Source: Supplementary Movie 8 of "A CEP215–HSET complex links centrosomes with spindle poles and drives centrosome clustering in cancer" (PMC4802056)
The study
The authors study how centrosomes are connected to the poles of the mitotic spindle in vertebrate cells, focusing on the centrosomal protein CEP215 and its binding partners. Part of the work uses cancer cell lines that carry extra centrosomes and asks how such cells divide when particular proteins are depleted.

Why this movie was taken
It is the control for the depletion experiments in N1E-115, a mouse neuroblastoma line in which more than 99% of cells are reported to have supernumerary centrosomes. The cells were transduced with a retroviral control shRNA, which is not meant to deplete CEP215. Imaging is live, at 37 °C and 5% CO2, at 5 min per frame. The single greyscale panel appears to be phase contrast (the imaging mode is not stated); no fluorescent marker is described for this movie, so centrosomes and spindles are not labelled. The file has 11 frames; no clock or scale bar is visible in the frames supplied.

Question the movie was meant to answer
How do control-treated N1E-115 cells go through mitosis, and into how many parts does a dividing cell separate?

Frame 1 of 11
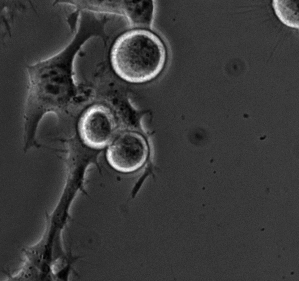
These are N1E-115 mouse neuroblastoma cells, nearly all of which are reported to carry extra centrosomes. In a normal division two centrosomes anchor the two spindle poles, chromosomes line up between them, and a contractile ring pinches the cell in two. Surplus centrosomes can each build a pole and pull the chromosomes several ways, but many cancer cells avoid this by clustering them into two groups; fixed N1E-115 cells cluster theirs into a pseudo-bipolar spindle by metaphase (PMC4260758). The control shRNA should leave CEP215 in place, so this cell line's own way of handling its centrosomes is being tested. Without labels, that can be read only from cell shape, any chromosome bars dark enough to show, and the number of daughters.

The interphase cells lie flat and adherent, with neurite-like processes and dark nucleoli in at least one nucleus. Among them, one large cell has rounded into a sphere with a bright phase halo, as cells do when they loosen adhesions and stiffen their cortex for mitosis. It is probably in mitosis before anaphase, since it shows no furrow, though its chromosomes cannot be made out clearly. Two smaller round cells press together nearby. They could be two neighbours in mitosis at once, or sisters of a division just before filming; shape alone cannot tell. A fourth rounded cell at the field edge, trailing retraction fibres, is only partly in view. The large cell and the small pair are the ones to watch.

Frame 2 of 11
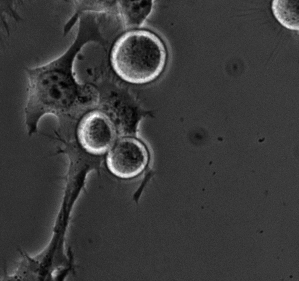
The large round cell is still holding its mitotic shape: after 5 min it is a smooth sphere with no elongation and no furrow, so the cortical tension that keeps it round is probably unchanged and cytokinesis has not begun. If it is before anaphase, its spindle is probably still gathering chromosomes and, perhaps, extra centrosomes. In other work, most RPE-1 cells given extra centrosomes divide in two only after a prolonged mitosis (PMC6422193), which gives time for clustering, but 5 min is too short to call a delay here.

The two smaller cells remain round and in contact, and shift together by a fraction of a cell width, more than the large cell does. Adhesion to each other, being carried by the flat cells beneath them, or a bridge left from an earlier division would all look the same. Neither has lengthened, furrowed or flattened. The flat neighbours keep remodelling their edges, and one draws in a pointed process, showing that interphase adhesion and actin turnover continue normally around the rounded cells.

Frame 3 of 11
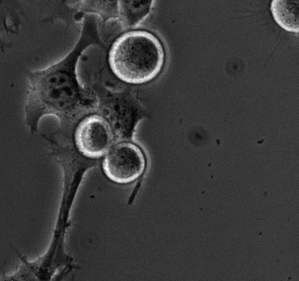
The large cell is still holding in its rounded state, now for at least 10 min of filming: its outline remains a smooth sphere, with neither the lengthening expected in anaphase nor a furrow. If it is in mitosis, the cell has probably not yet triggered anaphase. The hold is still too short to call a delay, and whether its poles are clustering cannot be seen.

The two smaller cells keep their contact and size as they shift together again. Neither lengthens, furrows or flattens, so they could still be two mitotic neighbours or a newly born pair; adhesion or carriage by the flat cells would explain the shared movement in either case.

The flat cells are the active ones. The thin process beside the lower small cell narrows to a rod, a process at the upper end of the cluster withdraws into a rounded knob, and a curved ruffle appears below the large cell, consistent with continuing actin turnover. In the nucleus of the large flat cell the nucleoli have changed arrangement, probably through nuclear rotation or a focus change; their persistence marks this cell as interphase.

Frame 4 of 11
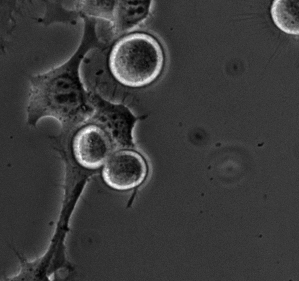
The large round cell is still holding, now for at least 15 min of filming, with no elongation or furrow. If it is mitotic, it has probably not entered anaphase, and the number of poles remains hidden.

The main event is in the flat cell between it and the smaller pair. This cell has pulled back the thin lamella that reached toward the large cell, leaving a sharp concave margin, fine strands like retraction fibres across the bared gap, and a narrow remnant where its side process was. Its body looks darker and more compact, so actomyosin contraction has probably outpaced adhesion here. The curved ruffle noted earlier may have been the start of this withdrawal. Interphase motility would explain it; early mitotic rounding is possible, but nothing yet shows it.

The two small cells move in the same direction as the retreating margin, still touching and round. This strengthens the idea that the flat cell carries them, without ruling out that they are sisters.

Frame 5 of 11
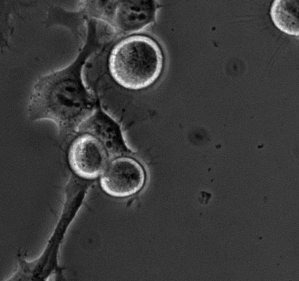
The flat cell beside the smaller pair keeps contracting its thick body, yet a thin sheet remains spread in front of it. The body's free margin has withdrawn again into a taut edge, and its upper end has narrowed to a point against the left neighbour, which fits actomyosin pulling the body inward. Beyond that edge, the ground toward the large round cell is not bare: a faint lamella, crossed by short dark fragments and fine fibres, reaches out to a small attached tip. It may have been left adherent as the body pulled back, or be fresh actin-driven spreading by this cell or its left neighbour. Dark round bodies, probably nucleoli, persist inside the contracting cell, which favours interphase motility over the mitotic entry I left open.

The small pair moves the same way again, still rounded and touching, and the rod below the lower cell has shrunk to a stub with fibres. Carriage by the retracting cell looks more likely, but whether they are sisters remains unsettled.

The large cell stays spherical without a furrow, now for at least 20 min, so if mitotic it has probably not begun anaphase.

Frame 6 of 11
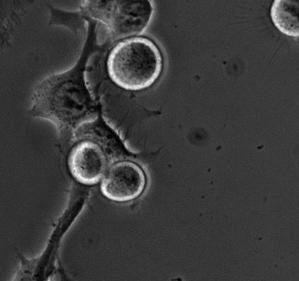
The flat cell beside the smaller pair is bordered by a thin sheet that is now held at discrete points. The faint lamella still covers the ground below the large cell, about as extensive as before, but its outer edge has drawn into a sharp point with a concave margin, as when a lamella is anchored at a few adhesions and pulled taut in between. A second, slender process now reaches out from the far end of the body's edge, so protrusion is restarting there. Short ribs along the thick margin suggest ruffling or tension where sheet and body meet. Protrusion and contraction at neighbouring stretches of edge are typical of interphase motility, and mitotic rounding becomes unlikely. The sheet could belong to this cell or to its left neighbour.

The cell body still shifts away from its left neighbour, stretching the connection between them into a narrower neck. The small pair moves with the body, not with the lamella, which again favours carriage; both remain round and touching.

The large cell, now round for at least 25 min, has neither lengthened nor furrowed. If mitotic, it is probably still before anaphase, and its chromosomes and poles remain unresolved.

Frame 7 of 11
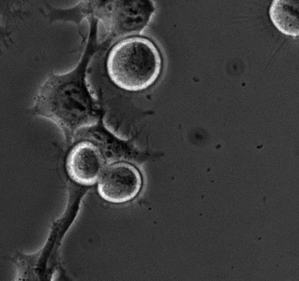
The flat cell beside the smaller pair is redirecting its spreading. Its granular body now pushes out beyond the end of the old taut edge into a thicker process, while the upper point of the thin sheet seen last time draws back slightly and fine spikes stand along the sheet. Protrusion is probably winning at one corner while tension still bows the margin inward nearer the neck. Dark round bodies remain clear inside the cell, which again fits interphase.

The small pair moves away from this new protrusion, so simple carriage by that cell's advancing body fits less well than I suggested; the two may be pulled by other contacts beneath them. Their contact is no broader than in the last two frames and both keep their size, so they are neither flattening against each other nor respreading.

The large cell stays spherical, now for at least 30 min, without lengthening or furrowing. If mitotic, it has probably still not entered anaphase; its darker interior does not resolve into a plate or poles.

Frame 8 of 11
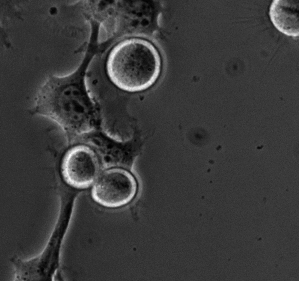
The flat cell beside the smaller pair is switching its leading edge again. It has pulled in the pointed process it was pushing outward, leaving a taut concave side, and now spreads a ragged fan from the same corner toward the large round cell. Actin assembly has probably moved to a new stretch of edge while the old protrusion lost adhesion, which is typical of interphase motility. Its dark round bodies persist.

The small pair moves away from that fan, still rounded and pressed together. A faint strand now lies beneath the lower cell's outer side. It could be the start of respreading or a process of the cell underneath.

The large cell shows no lengthening or furrow after at least 35 min, so its mitotic stage remains unproven. A rounded cell at the field edge, not discussed earlier, is a clearer candidate: it keeps radiating retraction fibres and a dark bar that could be an edge-on metaphase plate, though it is only partly in view.

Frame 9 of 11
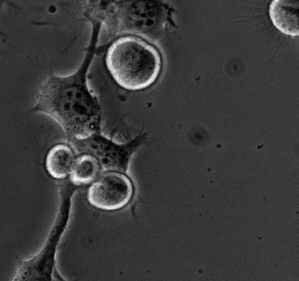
The upper of the two small round cells has divided in two, so its rounded state was mitosis. It was still one sphere 5 min ago, so furrow ingression fits within about one frame interval; its chromosomes may have begun to part earlier, since anaphase can start before the outline changes. Its daughters are each smaller than the parent, the outer one somewhat larger, and stay in contact across a narrow junction with interrupted halos, probably an intercellular bridge not yet cut. Two daughters fit a functionally bipolar spindle, probably with any extra centrosomes clustered, though the poles cannot be seen.

The lower cell stays undivided, with a dark mass inside that could be chromosomes. If these neighbours were sisters of an earlier division, they may be in near step.

The large cell, spherical until now, lengthens slightly, its length-to-width ratio rising from about 1.02 to 1.12, with a shallow dent on its upper side. This may be the first shape change of anaphase, or altered contact with the flat cell above. The field-edge cell still holds a single dark bar, as expected if its metaphase plate has not yet split. The ragged fan has narrowed to one process.

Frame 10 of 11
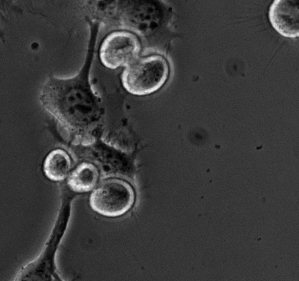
The large cell has entered cytokinesis, so its long rounded state was mitosis. After at least 40 min as a rounded cell, a single furrow has cut deeply from both sides within about 5 min, leaving two lobes, the lower somewhat larger, joined by a still-open neck. They lie along the direction in which the cell had lengthened in the last frame, so that lengthening was probably anaphase and the dent early ingression. An actomyosin ring is presumably closing between two separating chromosome sets: the upper lobe holds a dark bar and the lower a dark region away from the neck, though neither is clearly chromatin. One furrow and two lobes fit a functionally bipolar spindle, probably with surplus centrosomes clustered.

The field-edge cell shows chromosome separation more directly. Its single dark bar has been replaced within 5 min by two roughly parallel bars with a pale zone between them, while its visible outline is still round and unfurrowed. This is most simply a metaphase plate split into two anaphase sets moving apart; any third set outside the field would be missed.

The earlier pair of daughters remains rounded and in contact, one slightly angular where it sits between its sister and the lower neighbour, which still has no furrow. The flat cell has replaced its single process with a ruffled sheet.

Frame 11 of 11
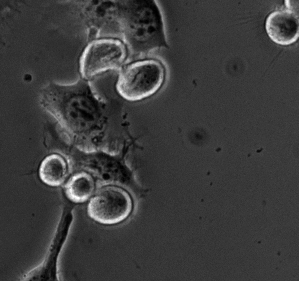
The large cell's furrow has closed to a narrow junction within another 5 min, leaving two daughters probably still joined by an intercellular bridge; final abscission cannot be judged. The upper daughter is already losing its spherical shape, stretching over the flat cell's neck with a straightened lower edge and a pointed corner. Its mitotic cortex is probably softening as adhesions re-form, while its sister stays rounder.

The field-edge cell has also cleaved, within 5 min of its two dark bars appearing: one smaller round body, holding a compact dark mass, meets a second across a tight constriction between the places those bars had occupied. A plate, then two separating sets, then a furrow between them is the order expected of a two-way anaphase, but the cell is cut off by the field edge, so its daughters cannot be counted.

The earlier daughters both remain round, and the one between its sister and the lower neighbour has become rounder, so neither is respreading. That lower neighbour still has no furrow.

Both divisions fully in view gave two daughters, consistent with functionally bipolar spindles and clustering of any extra centrosomes. The poles were not seen, and chromosome separation was visible only in the field-edge cell.

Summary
N1E-115 cells must turn a surplus of centrosomes into a workable spindle. If the extras gather at two poles, anaphase has two directions and the contractile ring makes one furrow. Here, rounded mitotic cells divided while flat neighbours continued interphase motility, alternately retracting and spreading.

The large cell was already round at 0 min and stayed spherical through 35 min. It lengthened slightly at 40 min, had one deep furrow along that axis at 45 min and was two lobes across a narrow junction at 50 min. The upper cell of the small pair was undivided at 35 min and two daughters, one somewhat larger, at 40 min, so furrowing took about one frame interval or less. Its lower neighbour stayed rounded and undivided to the end. A field-edge cell, only partly in view, held one plate-like dark bar from about 20 to 40 min, two separated bars at 45 min and a furrow between two bodies at 50 min, so chromosome separation and cleavage together took no more than about 10 min. Mitotic entry was never filmed, so total mitotic duration is unknown.

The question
Control-treated cells held a rounded shape, then cleaved with a single furrow into two parts. The upper small cell shows the outcome in frames 8 to 9, and the large cell shows the process in frames 9 to 11. Neither formed a third lobe. The field-edge cell shows the likely metaphase-to-anaphase step in frames 9 to 10 and had cleaved by frame 11, but its parts cannot be counted, and the lower small cell did not divide. In the companion shCEP215 movie, by contrast, two cells stayed rounded for roughly 110 and 140 min and then broke into at least three bodies each.

The movie answers the daughter-number question clearly for two cells, but only partly for the population. It also leaves mechanism open: clustered extra centrosomes probably explain the two-way division, as fixed N1E-115 cells form pseudo-bipolar spindles in about 90% of cases (PMC4260758), but poles and final abscission were not seen here.

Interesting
1. The large mitotic cell has roughly two to three times the volume of each small one, estimated from diameter, yet also divided in two. It may have higher ploidy, perhaps from an earlier failed cytokinesis, with correspondingly more centrosomes. The size difference is clear; its cause is a guess. Centrin and histone reporters, with DNA content measured afterwards, would test it.

2. The two touching small cells differed in timing: one divided by 40 min while the other stayed round for at least 50 min. If sisters, they may differ in centrosome number or checkpoint delay; only about a fifth of N1E-115 cells have equal centrosome counts at their two poles (PMC4260758), so sisters could inherit different loads. Confidence is low, because kinship and mitotic entry are unknown. Long lineage imaging with centrin and a checkpoint reporter would tell.

3. One large daughter changed shape as its furrow closed, while the small cell's daughters stayed mostly round at least 10 min after dividing. Contact with flat neighbours may speed or distort respreading. The difference is visible, but from few cells. Comparing isolated and contacting cells on micropatterns, with actin and myosin reporters, would test it.

